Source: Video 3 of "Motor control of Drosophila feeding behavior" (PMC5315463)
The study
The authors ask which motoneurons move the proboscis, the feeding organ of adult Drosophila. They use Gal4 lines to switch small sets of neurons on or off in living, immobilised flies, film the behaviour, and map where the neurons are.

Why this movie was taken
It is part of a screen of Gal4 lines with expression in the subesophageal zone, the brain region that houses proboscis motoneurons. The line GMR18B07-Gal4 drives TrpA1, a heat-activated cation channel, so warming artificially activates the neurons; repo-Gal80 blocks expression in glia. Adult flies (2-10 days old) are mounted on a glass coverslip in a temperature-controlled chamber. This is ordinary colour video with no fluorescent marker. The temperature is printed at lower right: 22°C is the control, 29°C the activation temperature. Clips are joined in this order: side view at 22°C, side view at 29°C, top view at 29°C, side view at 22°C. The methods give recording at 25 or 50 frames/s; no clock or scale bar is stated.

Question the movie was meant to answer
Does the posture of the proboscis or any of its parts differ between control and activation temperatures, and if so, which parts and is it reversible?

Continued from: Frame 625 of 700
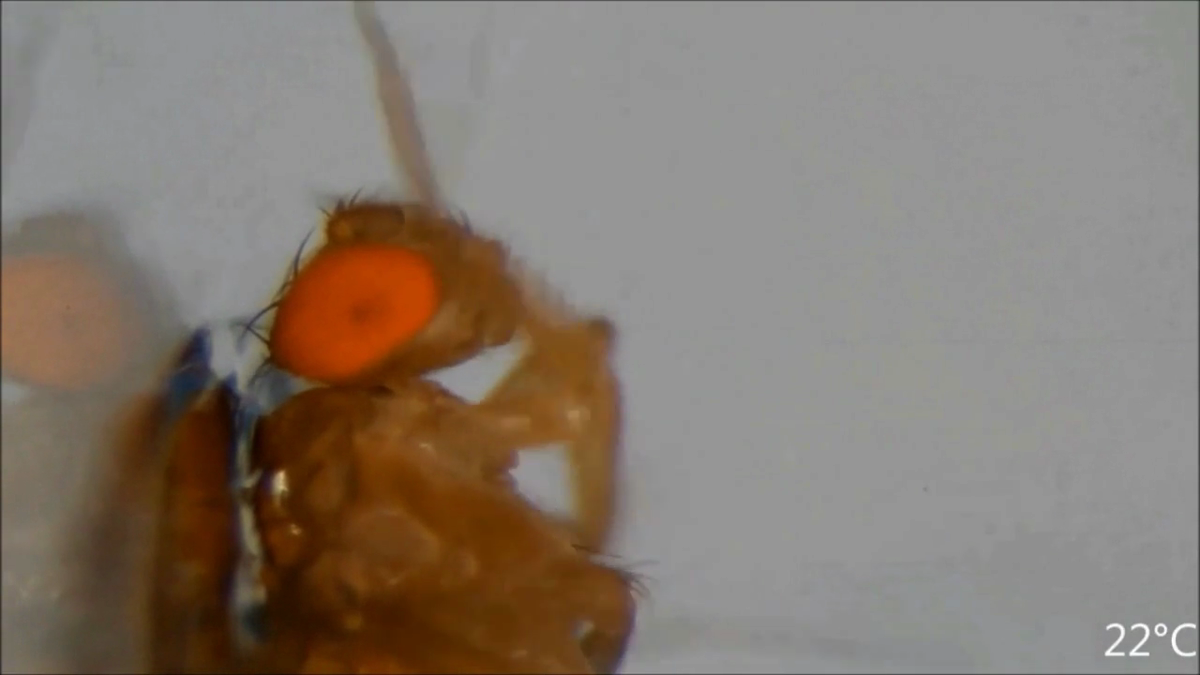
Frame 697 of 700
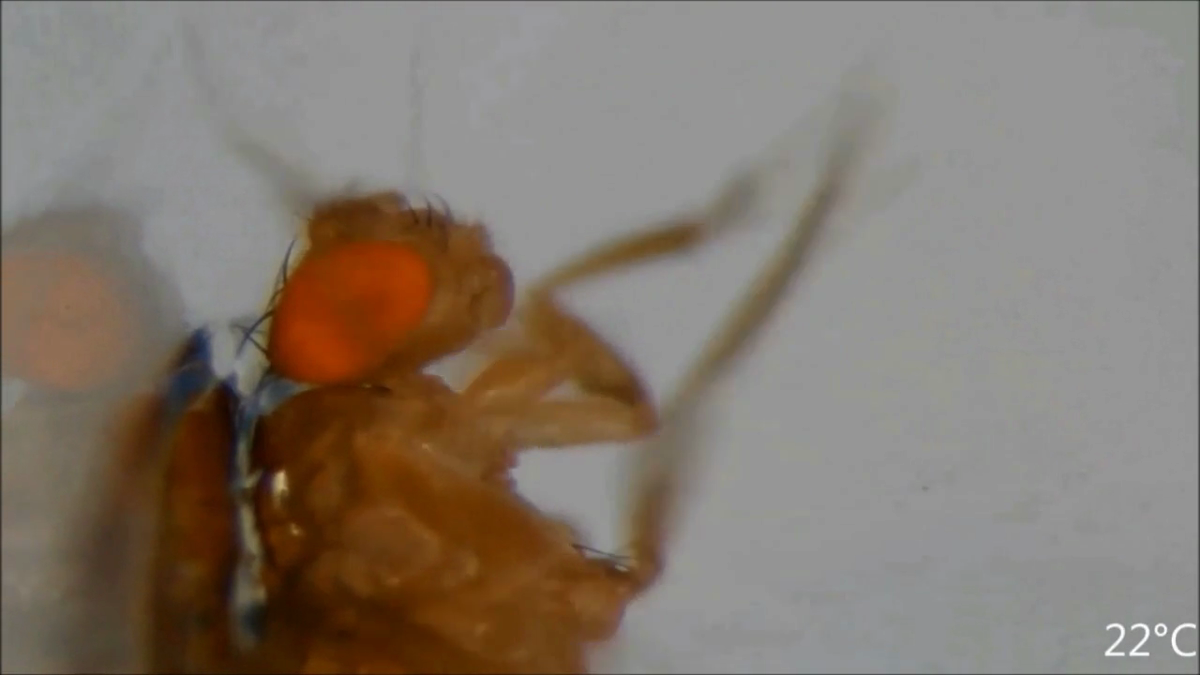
The fly keeps its proboscis folded to the end of the second 22°C clip, about 3-6 s in total if playback matches the recording rate, so recovery from heat-evoked protraction is maintained.

One foreleg repeatedly bends against the face, its coxa running back to the thorax, while the other folds and swings below it. Midway both forelegs leave the head more than once, and each time the mouthparts are fully exposed as the same compact bulge. Late on, the bent leg unfolds quickly, and by the end both forelegs angle forward while what is probably a more posterior leg reaches up from below. No thick rostrum or forward-bent haustellum leads out of the face, although small movements within the packed mouthparts would be missed.

Across the clips, limb struggling occurs at both temperatures but rostrum protraction only at 29°C. GMR18B07 activation thus probably drives rostrum lifting reversibly, with the haustellum only partly opened and little labellar spreading. In other work this line labels muscle-9 protractor motoneurons, together with other proboscis motoneurons and many brain cells (PMC7316511), so a direct motor effect is plausible. The movie itself cannot separate it from an upstream one, and it includes no heated fly lacking TrpA1.

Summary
Proboscis extension depends on separate muscles lifting the rostrum, unfolding the haustellum, and extending and opening the labella. Here, warming opens TrpA1 in GMR18B07 neurons and bypasses taste.

At 22°C (93-241, about 3-6 s if playback matches recording) the fly struggled with its proboscis folded; the packed mouthparts form a rounded bulge beyond the facial bristles (93, 201). Head and abdomen flexed and released together.

At 29°C in side view (243-391, about 3-6 s) the rostrum stood out from the head, with the haustellum bent forward. It held this posture while the legs moved, as expected from tonic protractor drive. Face-on (393-547, another 3-6 s), the proboscis lay near the midline and the labella changed appearance slightly as the head turned.

Back at 22°C (from 549, about 3-6 s) the proboscis was folded again and stayed so (clearest at 573, 651, 663). Cuts hide both transitions.

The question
Yes, proboscis posture differs with temperature, and the main part affected is the rostrum. It is folded at 22°C (93, 201) and protracted at 29°C (243-391, clearest at 319). The haustellum is carried outward and stays bent roughly 60° from the rostrum's line, so it is at most partly extended; its folded angle at rest is hidden. The labella show no clear wide spreading face-on (455, 493), although there is no 22°C face-on view for comparison. The folded posture returns and persists at 22°C (549-697), so the effect is reversible.

The movie answers clearly for the rostrum and only partly for haustellum and labella. Alone, it cannot separate TrpA1 activation from heat. Companion movies help: the same line driven by light lifts its rostrum into the same posture and folds it again, and two lines with TrpA1 in other neurons do not lift the rostrum at 29°C. Motoneurons and upstream neurons remain unseparated, though other work finds muscle-9 protractor motoneurons in this line among other motoneurons and brain cells (PMC7316511).

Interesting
1. The haustellum keeps a nearly constant bend while the rostrum is lifted (243-391). In other work muscle 9 alone lifts the rostrum and also extends the haustellum somewhat, while muscle 4 is the haustellum extensor and its motoneuron is not listed for this line (PMC7316511). Its extensors may thus not be recruited, or its flexors may be active. I am confident of the posture, not the cause. Muscle calcium imaging, or co-activating haustellum extensor motoneurons, could separate these.

2. The labella alternate between rounded and angular outlines at 29°C in step with small head turns (about 443-447 and 493-533). Viewing angle probably explains most of this, because the haustellum points toward the viewer, but weak labellar activity coupled to head movement is possible. Sharper face-on filming with the head fixed at both temperatures would test it.

3. Struggling by legs and abdomen continues at both temperatures without disturbing the lifted rostrum (319, 461-473). Proboscis and body motor circuits may run independently, with tonic drive overriding any inhibition during struggling. I am fairly sure of the dissociation, less of the mechanism. Graded optogenetic activation during tracked leg movement, with genetic controls, could reveal weak coupling.

